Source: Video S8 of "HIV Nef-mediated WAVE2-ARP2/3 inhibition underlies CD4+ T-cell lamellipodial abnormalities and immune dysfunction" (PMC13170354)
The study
The authors film human CD4+ T cells by time-lapse microscopy, with and without HIV infection, and compare their shape and movement with those of uninfected cells given small-molecule inhibitors of actin regulators.

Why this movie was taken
It tests an inhibitor of P-REX1, a protein that activates the small GTPase Rac. The paper describes using P-REX1 inhibitors on uninfected primary human CD4+ T cells and on CEM T4 cells; the methods list Compound 5408-1697 at 30 µM. The images are greyscale transmitted light, with no fluorescent marker evident in the frames seen. The methods give 1 s between images and playback at 25 frames per second. The file may join several clips: the first frame is a dark, close view without clock or scale bar, while the last is a wider view with a 10 µm scale bar and a clock at 01:41.338 (min:sec.msec). Which clips are treated, and which cell type each shows, is not certain from these two frames.

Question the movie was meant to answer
What do the shape, edges and movement of CD4+ T cells look like when P-REX1 is inhibited?

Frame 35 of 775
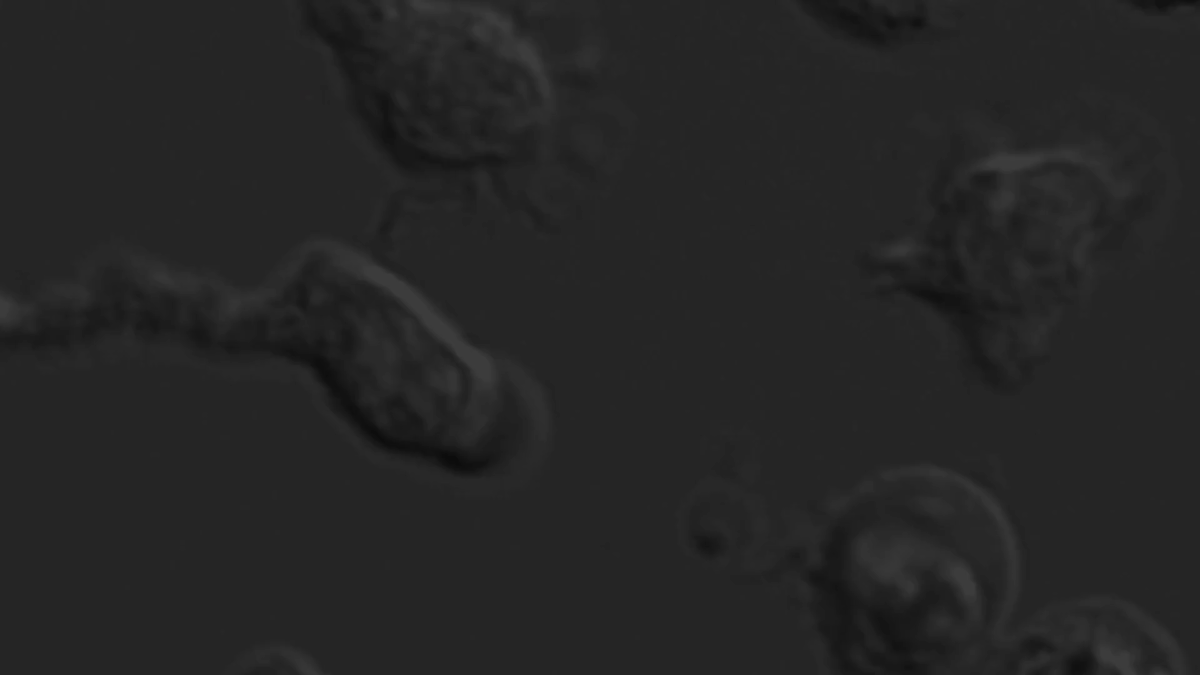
These CD4+ T cells move by remodelling the actin cortex beneath their membrane. At the front, Rac switches on the WAVE complex and Arp2/3, whose branched actin pushes out thin sheets (lamellipodia). At the rear, Rho-driven myosin II contracts and gathers the membrane into a trailing uropod. P-REX1 loads Rac with GTP downstream of PIP3 and Gβγ, so it can link chemokine-receptor signals to protrusion. The opening card names these as uninfected primary human CD4+ T cells under P-REX1 inhibition, so the test is how much of their edge and movement depends on this route to Rac; other Rac activators, such as DOCK2, could compensate.

The cells here take several shapes at once. One is strongly polarised, with an elongated body, a smooth, rounded, clear cap at one end and a long, lumpy tail at the other. That suggests a front and a rear that has stretched or failed to let go, though a single frame cannot show direction. A neighbour bears thin, finger-like processes, either filopodia or retraction fibres, and another has a ragged, spiky edge. A third carries a wide, clear, organelle-free dome, which could be a pressure-driven bleb or a spread lamella. All are treated cells, but with no untreated cells alongside, these shapes cannot yet be put down to lost P-REX1 activity.

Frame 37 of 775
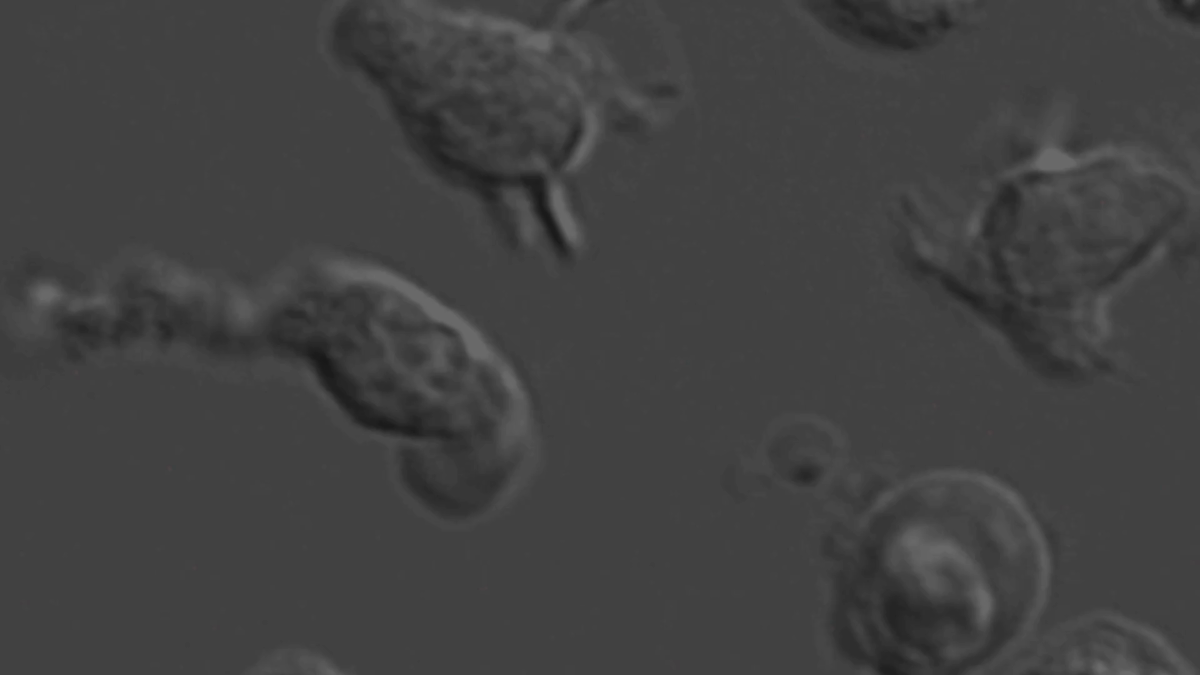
The polarised cell has redirected its front without visibly giving up its tail. Its clear, organelle-free cap, previously in line with the body, now appears as a rounded lobe turned toward one side and set off from the granular body by a narrow shoulder. That fits either a bleb, where cortical pressure pushes membrane through a weak spot, or a lamella swinging to a new site of actin assembly; greyscale images cannot separate them. The lumpy tail persists, so rear adhesion or slow retraction may still hold it.

The neighbour's thin processes are now stout, straight rods, as bundled actin might produce, although sharper focus could add to this. The ragged cell has spread a spiky fringe along one flank, while the cell with the wide dome keeps it smooth and rounded. This is a step between two successive images whose true interval is not shown, so no rate can be given. Under P-REX1 inhibition, these edges are clearly still remodelling.

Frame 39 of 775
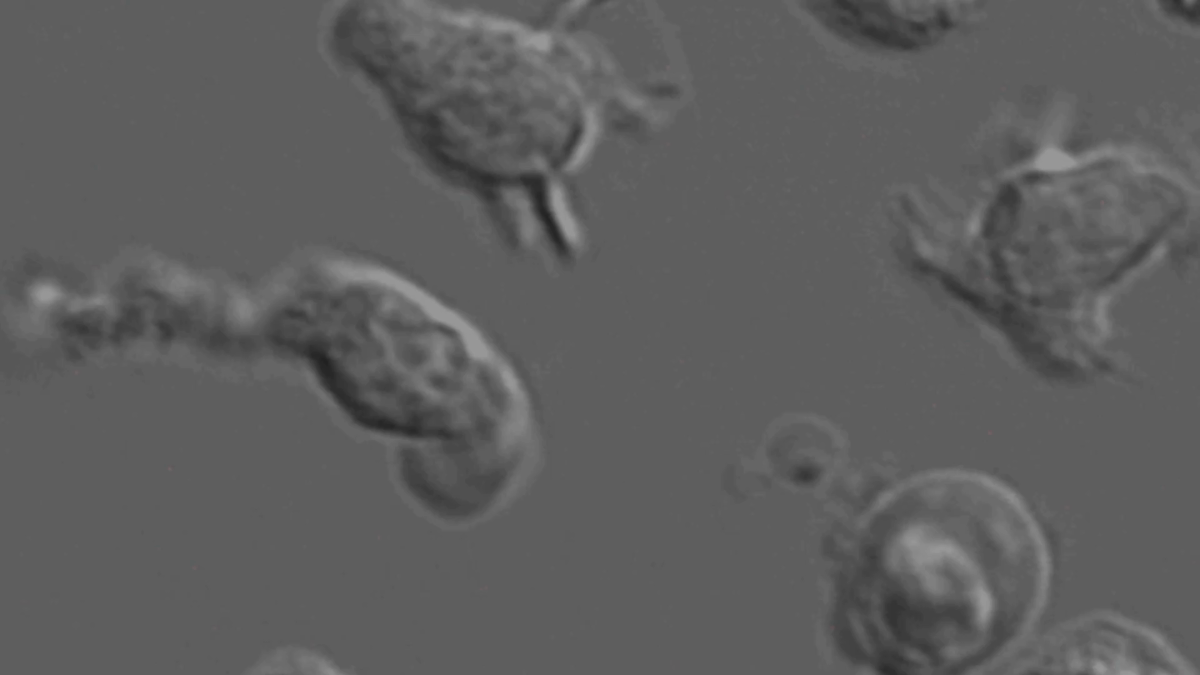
The cells show no change in shape or position over this interval: the polarised cell's clear lobe, its lumpy tail, the neighbour's straight rods, the spiky fringe and the smooth dome all keep the same outlines. Even the granules inside the polarised cell stay in place. In living T cells, granules usually jostle within a second or two, so this is one image held during a fade-in, as the uniform brightening suggests. The stillness is therefore no evidence that P-REX1 inhibition, or anything else, has frozen the actin cortex or stabilised these edges.

The earlier swing of the lobe still stands as a real change between two images of the same cells, since the tail, body and neighbours all carried over. Whether the lobe is a bleb or a lamella, and whether the tail is held by adhesion, remains open until more of the cells' movement is seen.

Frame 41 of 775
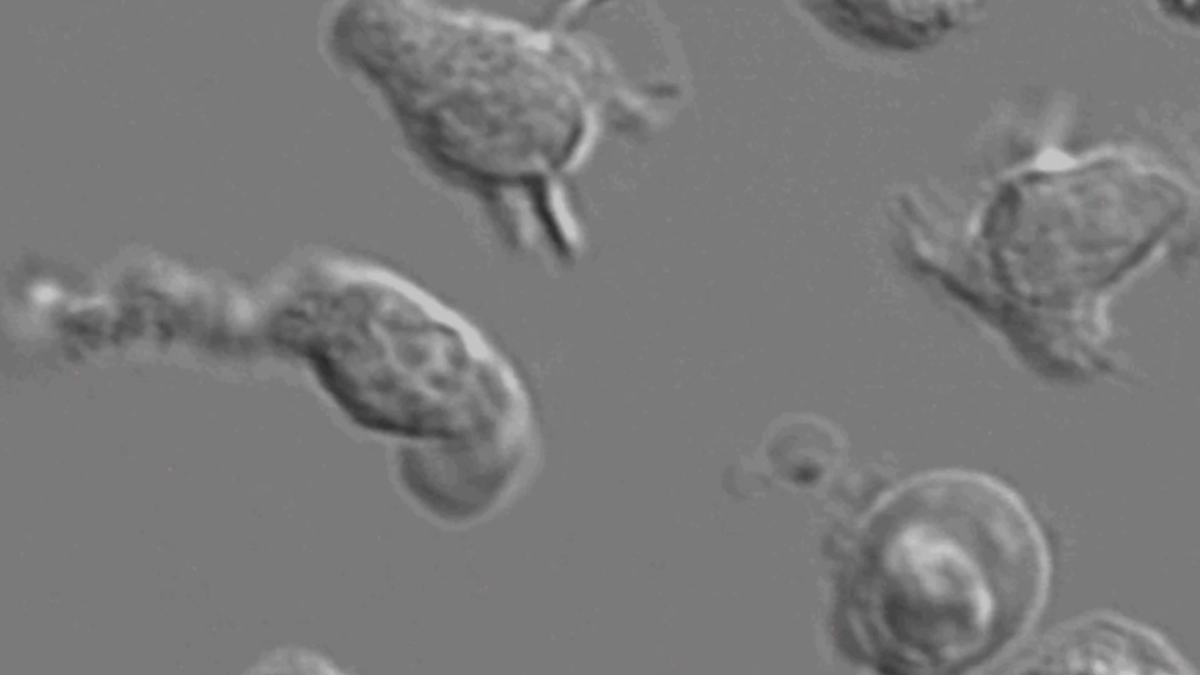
The cells again show no movement: the polarised cell's lobe, tail and granules, the neighbour's rods and the spiky fringe all match the previous frame, while the whole field, including the empty medium between cells, has brightened evenly. This supports the reading of one image held during a fade-in, so the interval says nothing about Rac activity, actin turnover or the effect of P-REX1 inhibition.

The fuller contrast does show how the polarised cell is organised at this one moment. Its granules stay in the main body and are absent from the clear lobe. A dense actin meshwork in a lamella would exclude them, but so would a fresh bleb that cytosol had filled before organelles could follow. Movement should help separate these: a bleb usually balloons out within seconds and then retracts more slowly, while a lamella extends more steadily and often ruffles.

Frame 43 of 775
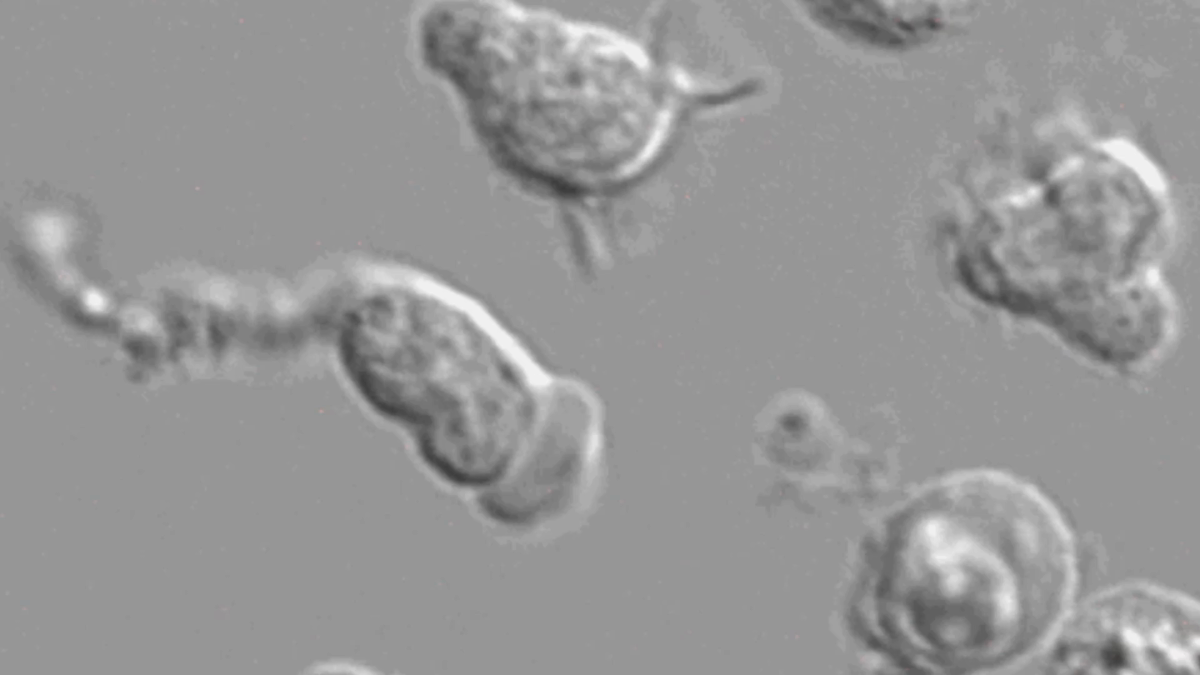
The polarised cell replaces one clear front lobe with another, probably by successive blebs. Its granular body now bulges where the earlier clear lobe lay, with a notch behind the bulge, and a new clear lobe sits just ahead. A thin curved line separates lobe from granules, as the old cortex would if pressure had driven membrane off it. This favours a bleb over a lamella, though unlabelled images cannot confirm it. The tail travels with the body, its far end now curved, so it has neither fully retracted nor stayed anchored behind.

The whole cell has shifted, but its neighbour and the domed cell have shifted the same way, so this need not be crawling. Shape change is clearer than movement: the neighbour's lower rods are fainter and one side process sharper, and the ragged cell has withdrawn its spiky fringe into rounded lobes, while the domed cell changes little. Drift alone cannot explain these changes, so the cortex of these P-REX1-inhibited cells is actively remodelling.

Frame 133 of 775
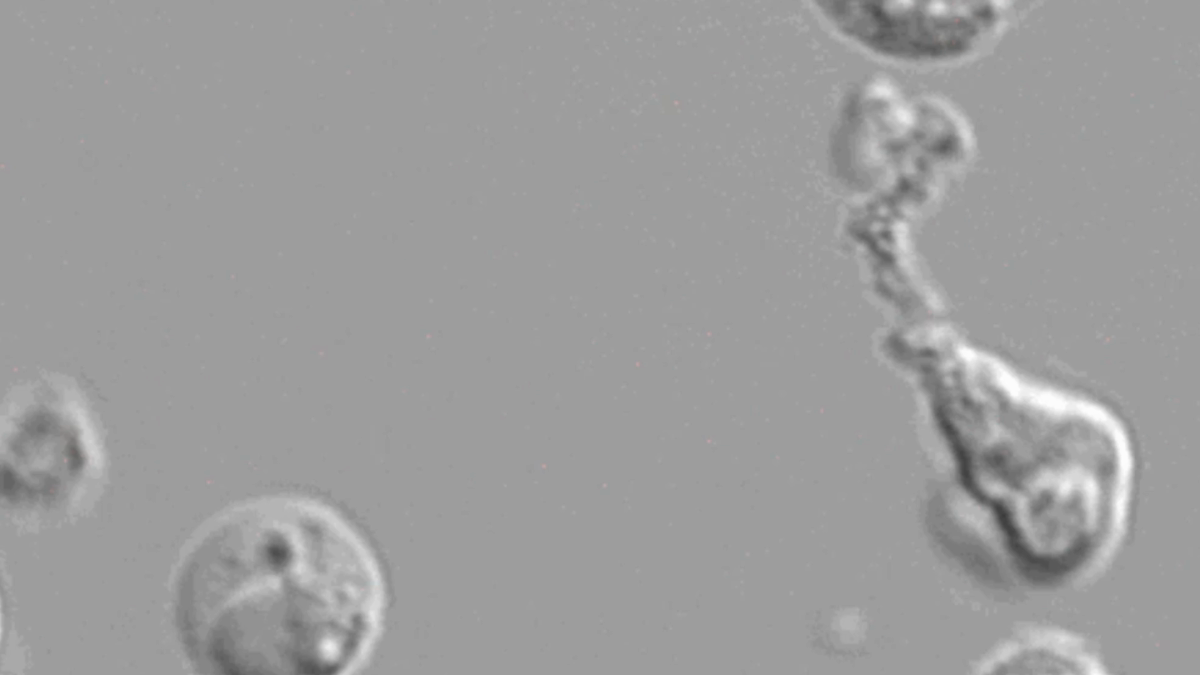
The polarised cell keeps blebbing at the pole opposite its tail. Clear lobes form or reshape there in nearly every successive image, first to one side and then the other, with arc-like borders at their bases, and granular cytoplasm repeatedly follows. For a time, a waist divided the body while a rounded mass, probably the nucleus, passed forward. This suggests that myosin-driven cortical pressure detaches membrane and a contracted ring squeezes the contents through. The front is now broad and granule-filled, with one faint lobe beside it.

Loose debris and most other cells travel the same way, while one cell stays put through most of the clip, so the medium is probably carrying them. The tail has swung about the body with little shortening, so it is not anchored.

Vigorous shape change without clear crawling fits poor adhesion. Bleb expansion does not require Rac-driven branched actin, and in primary CD8+ T cells lowering Arp3 replaces lamellipodia with blebs at the leading edge [PMC7028084]. Blebbing under P-REX1 inhibition would therefore fit a weakened Rac-Arp2/3 front, although nothing here reports Rac activity.

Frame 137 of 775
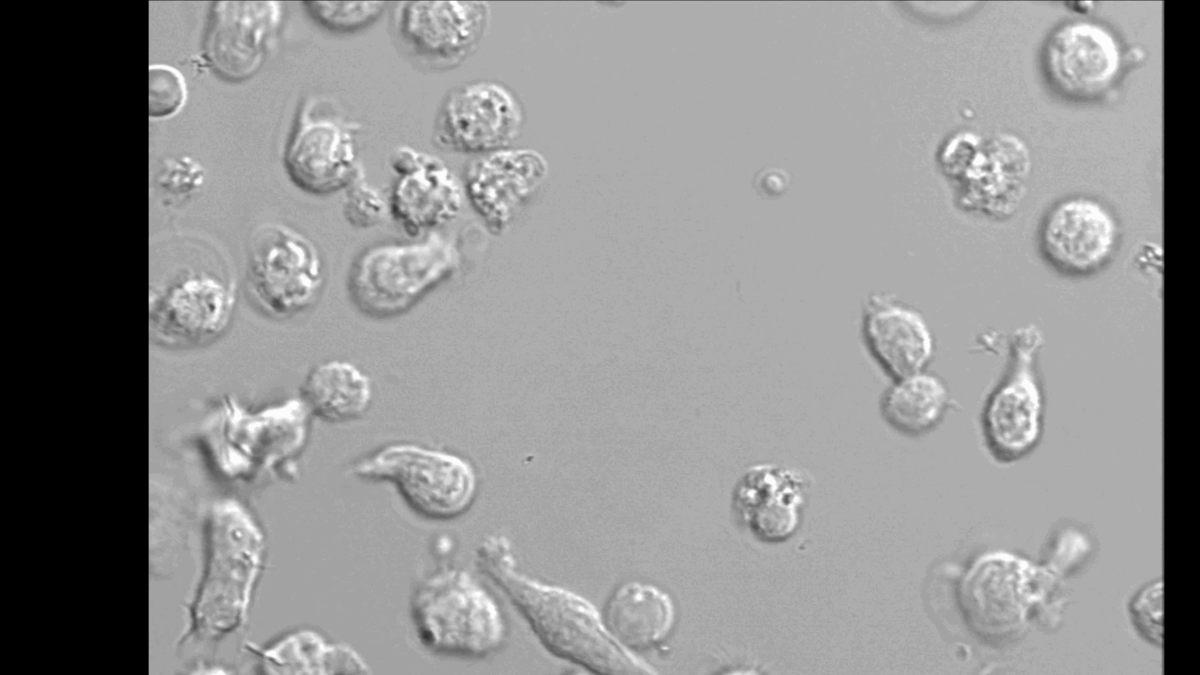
The film has cut to a new, wider field under the same inhibitor, so the differences from the last note are between cell populations and are not a response over time. The tailed form recurs here: several cells have a rounded, granular body tapering to a narrow tail, in some ending in a knob. That is consistent with a myosin-contracted rear, or uropod, and suggests that the earlier polarised cell was not a lone oddity.

The cells differ widely. Some are round and smooth, probably unpolarised. One is ragged with stiff, spiky projections, which need actin support. Another has its granular contents gathered to one side within a wide, clear, rounded envelope. That could be a very large bleb, with membrane lifted off the cortex, or swelling in a dying cell. A few coarse, lumpy cells and granular fragments look apoptotic, so not every bulge here should be read as a motility structure.

This mix shows that P-REX1 inhibition does not impose one shape, but the cells' movement has yet to be seen.

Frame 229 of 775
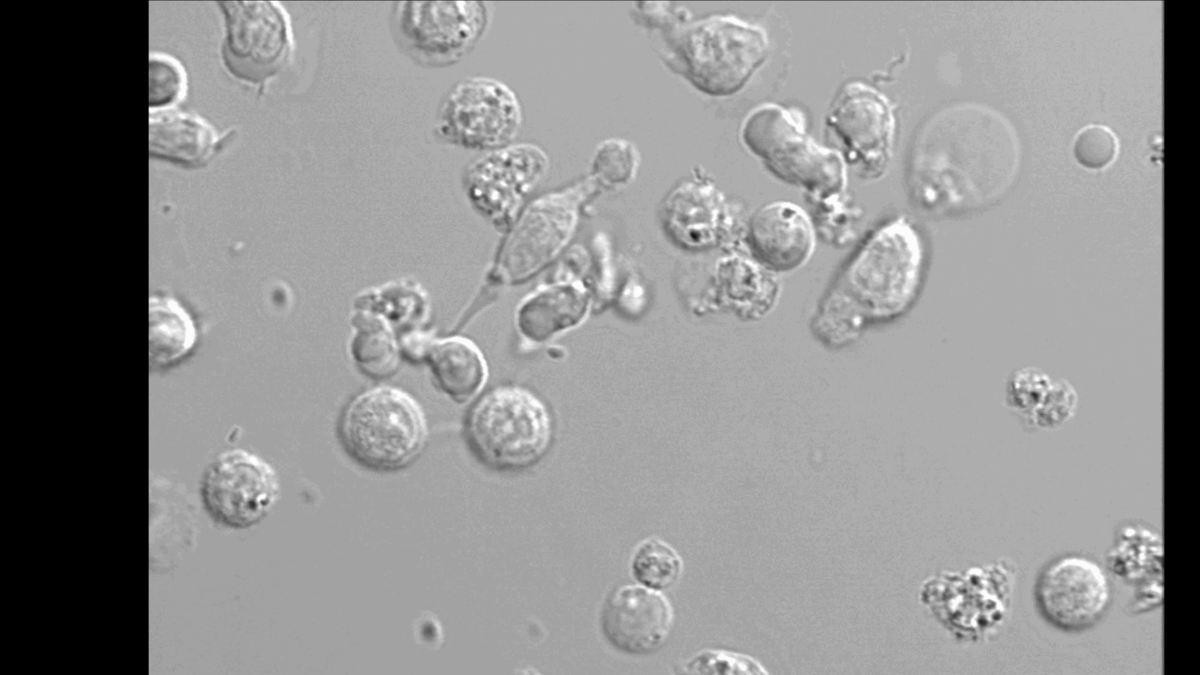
Most of these cells are being carried by the medium rather than crawling. Round and tailed cells alike travel in one direction, while two coarse granular cells, a smooth round cell and a speck of debris stay in place, so the stage is not moving. The study's untreated T cells on fibronectin behave differently, crawling past immobile neighbours behind broad, ruffled fronts.

The long spindle-shaped cell lags because it keeps meeting the stationary cells. Its fine, upstream end first lies against the smooth round cell while the body is carried on, as a weak tether would allow, and then comes free. Its knobbed, downstream end later runs up against a coarse granular cell, where the body shortens and thickens. Either end could be the uropod, since the flow, not the cell, sets the heading. Other drifting cells bend, straighten and reshape their edges while keeping tails or spikes, so their cortex remains active despite little evident traction.

A nearly empty balloon with its remaining granules at one side has drifted in. It is probably a swollen, dying cell, which favours death over giant blebbing for the similar envelope noted earlier. Different cells now fill the field, so the rounder, more fragmented mix cannot be read as a slow response to P-REX1 inhibition.

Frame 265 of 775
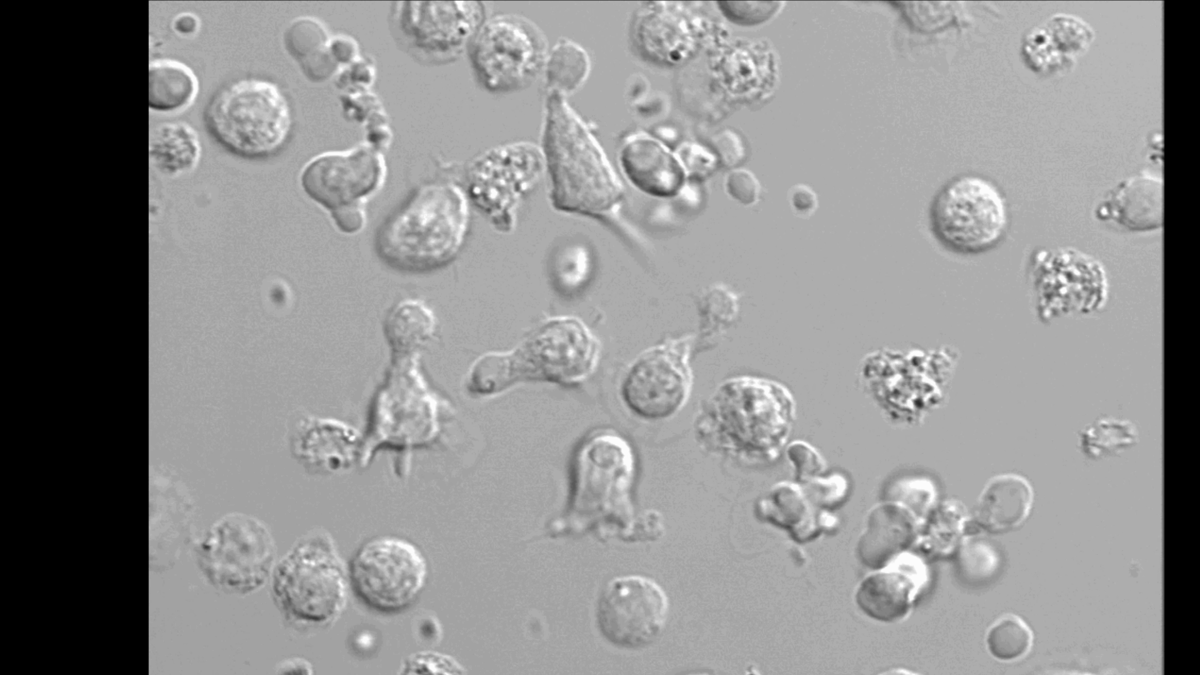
Contact and shape change now stand out above the drift. One of two round cells reaches the lagging spindle cell and slows beside it, while its former neighbour stays round and is carried on. The slowed cell peaks toward the spindle and the stationary granular cell, grows fine spikes on its other flank, then draws out a tapered process pointing downstream, and finally shortens into a smooth ovoid as it moves on. A tether stretched against the flow would point upstream, so this looks more like the cell polarising by its own local actin assembly after contact, although brief adhesion could have slowed it.

The spindle cell contracts into a wedge, and its straight tail swings across to the other side of the body, so the tail is not firmly anchored. Newly arrived tailed cells straighten, shorten and sprout several blunt basal processes, so their cortex is actively remodelling. Two smooth bodies joined by a beaded string also keep changing: one elongates, grows a clear lobe, then forms small blebs at new places. They may be blebbing cells entangled by their tails, though apoptotic fragmentation could look similar. Coarse granular cells change less.

P-REX1 inhibition thus leaves these cells able to polarise and remodel around contacts.

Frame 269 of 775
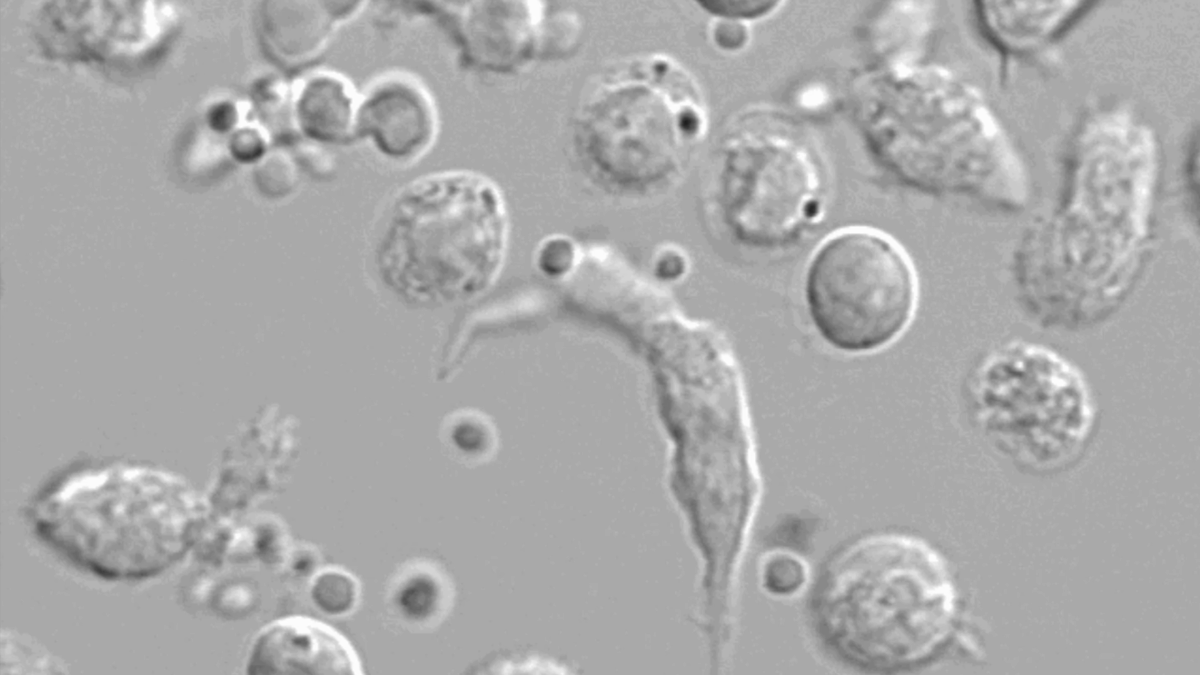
The film has cut to a third group of cells, so their different shapes are not a change over time. Elongation is most extreme in one long, bent cell. Its granular body tapers to a thin tail at one end, while the other bends into a paler, nearly granule-free segment ending in a pointed side process. Its scalloped flanks suggest uneven cortical contraction or loose membrane folds, and the tapering ends suggest tension or bundled cytoskeleton. A broad, flat lamella is not evident, but direction and adhesion cannot be judged yet.

A neighbouring cell is pointed at one pole and carries a rough, knobbly appendage at the other, possibly a uropod, though an attached cell fragment is also possible. Two rounded cells have a pale rim around their granular contents, as a thin lamella or lifted membrane could produce. Beaded clusters again suggest apoptosis.

Elongated and tailed cells now appear in all three clips of P-REX1-inhibited cells. They recur, then, but chosen close views do not show how common they are.

